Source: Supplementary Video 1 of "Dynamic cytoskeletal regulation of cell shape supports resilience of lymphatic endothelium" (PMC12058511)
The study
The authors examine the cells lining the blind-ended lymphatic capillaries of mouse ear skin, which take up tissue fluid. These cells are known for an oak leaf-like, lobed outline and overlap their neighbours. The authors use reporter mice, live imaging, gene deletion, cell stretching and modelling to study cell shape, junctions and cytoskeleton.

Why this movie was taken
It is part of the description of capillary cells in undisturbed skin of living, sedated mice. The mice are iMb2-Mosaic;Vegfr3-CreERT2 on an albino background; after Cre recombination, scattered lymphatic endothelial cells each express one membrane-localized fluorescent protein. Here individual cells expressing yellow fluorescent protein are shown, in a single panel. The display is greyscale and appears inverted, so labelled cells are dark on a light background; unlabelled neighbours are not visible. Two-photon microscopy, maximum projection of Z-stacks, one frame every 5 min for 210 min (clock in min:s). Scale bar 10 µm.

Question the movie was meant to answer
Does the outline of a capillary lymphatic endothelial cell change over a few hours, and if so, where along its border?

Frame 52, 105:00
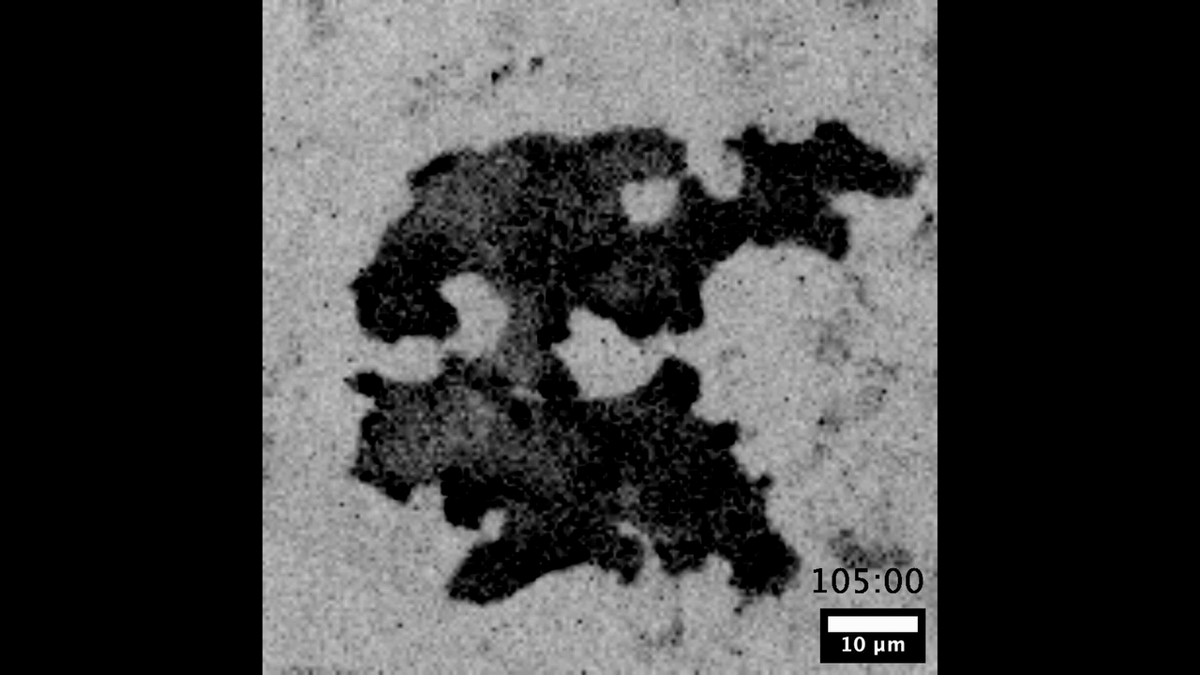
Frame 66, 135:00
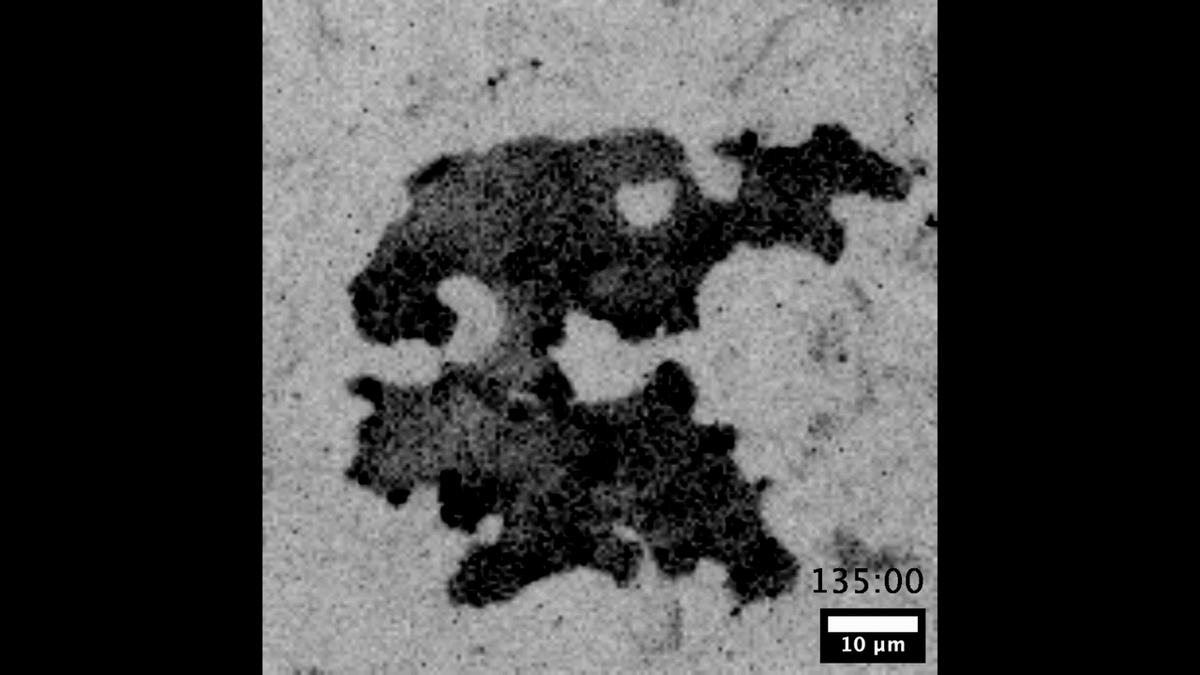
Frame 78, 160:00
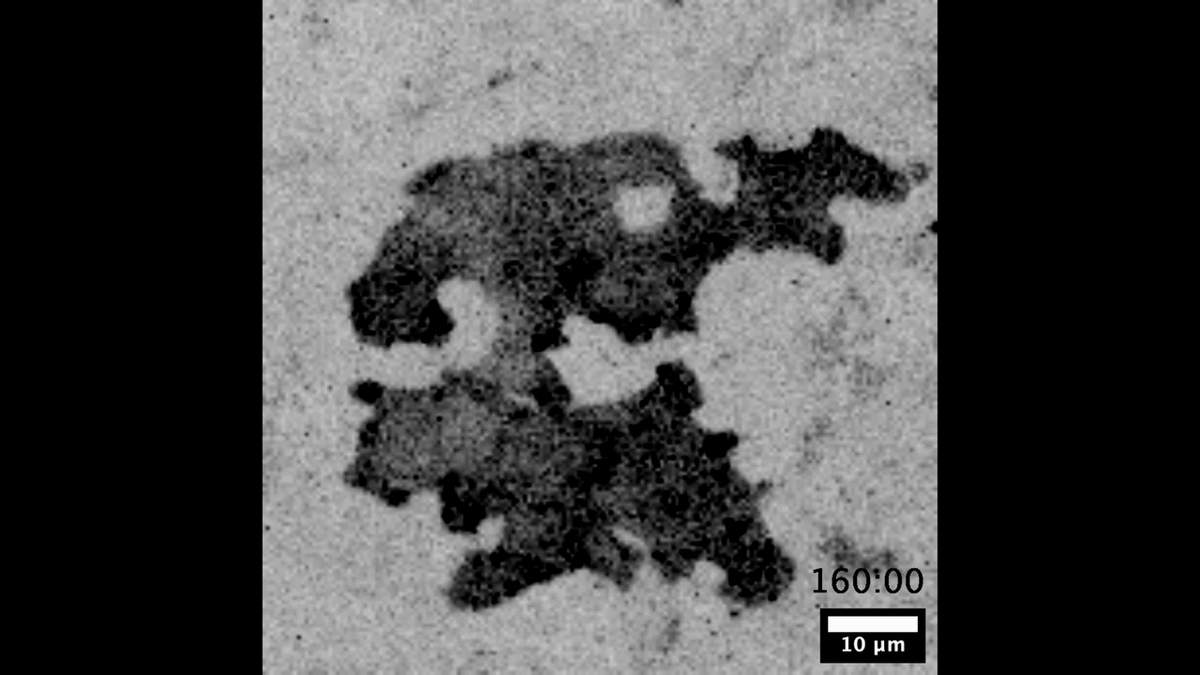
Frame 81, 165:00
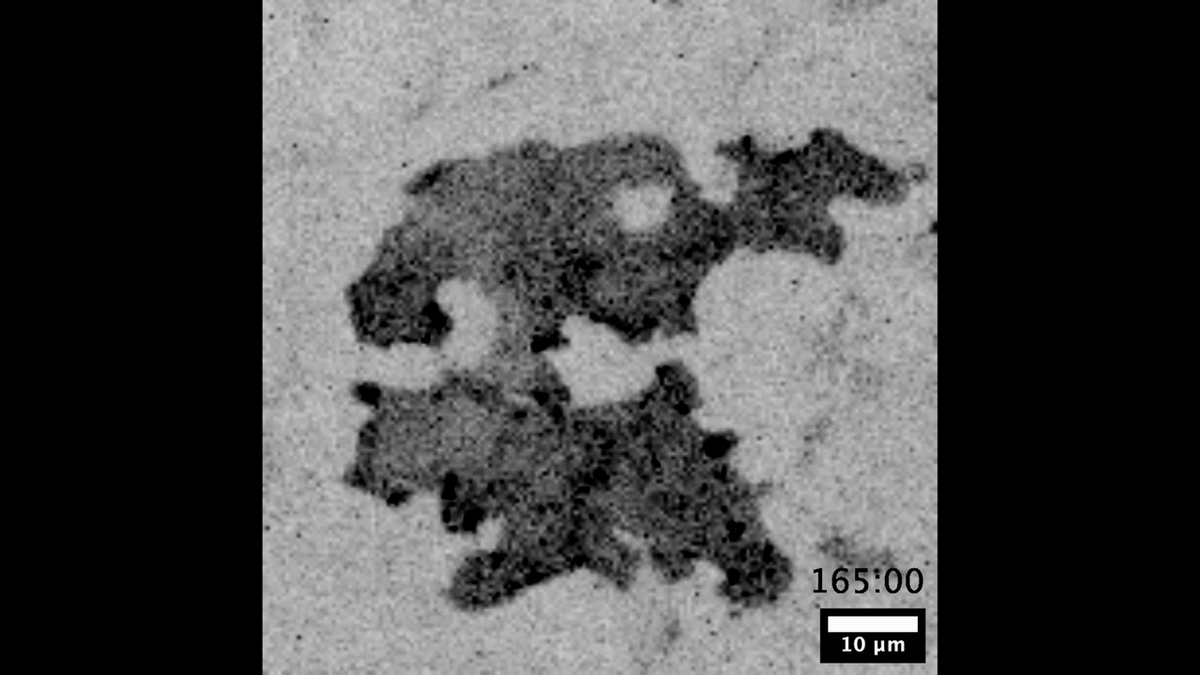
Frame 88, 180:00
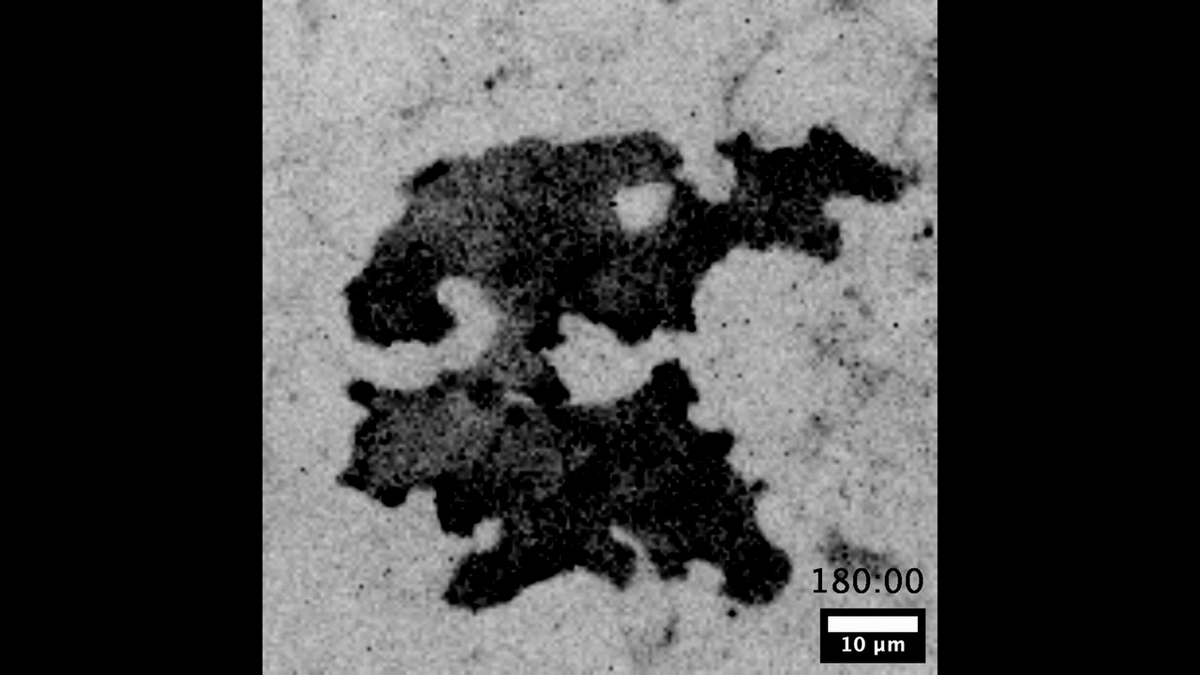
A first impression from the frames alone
A pale slit opens in the bridge, then shrinks, leaving a small pale spot above a discrete dense dot. Seen: the bridge stays paler than either half. Around 95-105 min a short pale slit appears above a dense patch. It becomes a fine oblique line by about 155-160 min, stays pale when signal rises near 180 min, then shortens to a small pale spot above a compact dense dot by 200-210 min. Membrane beside it never parts. Inference: one cell could be forming and closing a small gap in a strained neck and gathering the membrane into a dense cluster. Two same-label cells meeting at an overlap seam, with a small flap opening for fluid, would look similar. A fold that tilts and flattens is the plain alternative. If it is a transient opening, fluid or cells might pass at a place other than a lobe flap, and the background describes nothing like that.

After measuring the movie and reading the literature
Small slit appears where two cells probably meet
In one movie of undisturbed mouse skin, one slit about 3 µm long and at most about 1 µm wide appears within about 15 minutes inside a labelled lymphatic patch and stays to the end; it is most simply a spot where two neighbouring cells overlap less, rather than a hole torn in one cell, but this could not be proved.

This concerns one slit in one patch in one movie. The tests that would decide its nature (single optical sections, a junction or nuclear marker, a second colour, a tracer) cannot be run on a projected single-colour file.

The first reader saw a pale slit open in the membrane bridge, then shrink above a dense dot. The opening is real. With repeated frames removed and drift corrected, the spot is no paler than the lower cell body until 90 min, then rises to about 0.55 of the way to background by 115 min, and is detected in all 23 images from 100 min on. It is the strongest interior change, +0.61 against a spread of 0.079; the next is +0.35. It measures about 3.3 by 1.0 µm, near the resolution limit.

The later steps need correcting. The slit does not close. It narrows near 145 min, widens again, and ends about a quarter shorter with unchanged peak paleness. The dense dot is not made by closure, because a blob is visible beforehand.

Area points to two cells. The patch covers about 2,000 µm2 and splits at the seam into about 985-1,170 and 845-1,005 µm2 whichever threshold or seam shift is used. Published single cells average 900-950 and reach about 1,300 (Fig 2d, read by eye). Same-colour neighbours are common in this mouse line. So a gap in one strained neck is unlikely, and the reader's alternative, an overlap seam, is favoured, at about 60%.

Other support proved weaker. The dark band beside the slit fades as it appears, but so do one of six free rims and the upper body. Brightness fits two layers, yet free tips are as dark. The band was already interrupted nearby at 0-20 min. A border tilting in the projection stays possible (about 25%), though edge sharpness shows no step at onset. Whether the slit is fully open, what caused it, and whether anything passes are untested; an unlabelled neighbour may lie beneath.

The paper reports border remodelling in this movie, at lobes but not concave regions, and models overlaps that shorten with fluid. I found no mention or picture of the slit in what I opened. Gaps closed by lamellipodia are known in other endothelium. This is most likely a single modest case of known overlap remodelling; what is new is its timing and its place away from a lobe tip.

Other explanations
1. A fold or tilted border flattening, or local depth change. FOR: maximum projection; global dimming at 160-175 min; diffuse fading at 105-135 min also in a free tip and the upper body. AGAINST: edge sharpness shows no step at onset (19.97 at 90, 19.90 at 110 min); the slit is the largest local change (+0.61, next +0.35) and survives the dimming and recovery. A local tilt cannot be excluded. About 25%.
2. Pore or tear in one cell's neck, then repair. FOR: no separate edges are visible in the bridge. AGAINST: area fits two cells; no closure. About 6%.
3. An unlabelled process or leukocyte pushing sheets apart. FOR: width fluctuates. AGAINST: nothing can be seen; it stays in place nearly 2 h. About 6%.
4. Noise, compression or registration artefact. AGAINST: detected in every distinct image from 100 to 210 min (23 of 23, threshold 0.4) at one place. About 3%.
5. Closure gathering membrane into a dot: contradicted; the blob precedes the slit and there is no closure.

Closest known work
Nearest: PMC12058511 (source; passages, figures, supplements opened). Same movie and tissue; overlaps remodel and shorten after fluid injection; clefts between overlapping cells as fluid route. Left as new: the timed appearance and persistence of one slit, and its place away from a lobe tip.
PMC7815704 (passages opened): cultured/blood endothelium, spontaneous intercellular gaps closed by small lamellipodia. Same: local gaps at borders. Differs: cell type; no closure seen here.
PMC11294460 (first passages opened): dendritic cells cross lymphatic endothelium at multicellular junctions. Differs: no crossing cell here.
PMC6546724 (opened): search words gave no match.
PMC6119192 (abstract opening only, a check, not opened): oscillating junctional lamellipodia in growing blood vessels.
PMC2118470 (Baluk 2007) and PMC9643678: not in the open collection; flap model known here only through the source paper.

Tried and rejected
Band fading as proof of lost double thickness: control rims run; one of six free rims (lower-cell tip) and the upper body fade as much, and most rims are clipped, so downgraded. Intensity additivity: not decisive. Edge-width estimate for a full-gap simulation: failed (19 px), not used. Focus drift: no step at onset by edge gradient, but local tilt untested. Dot density: blocked by clipping. Per-frame maximum in a search window: confounded by noise before 95 min, replaced by fixed ROI. Hand-placed seam: area split robust to 20 px shifts and three thresholds, though the seam's position is still an assumption. Videos 3 and 4: wrong label, too short.

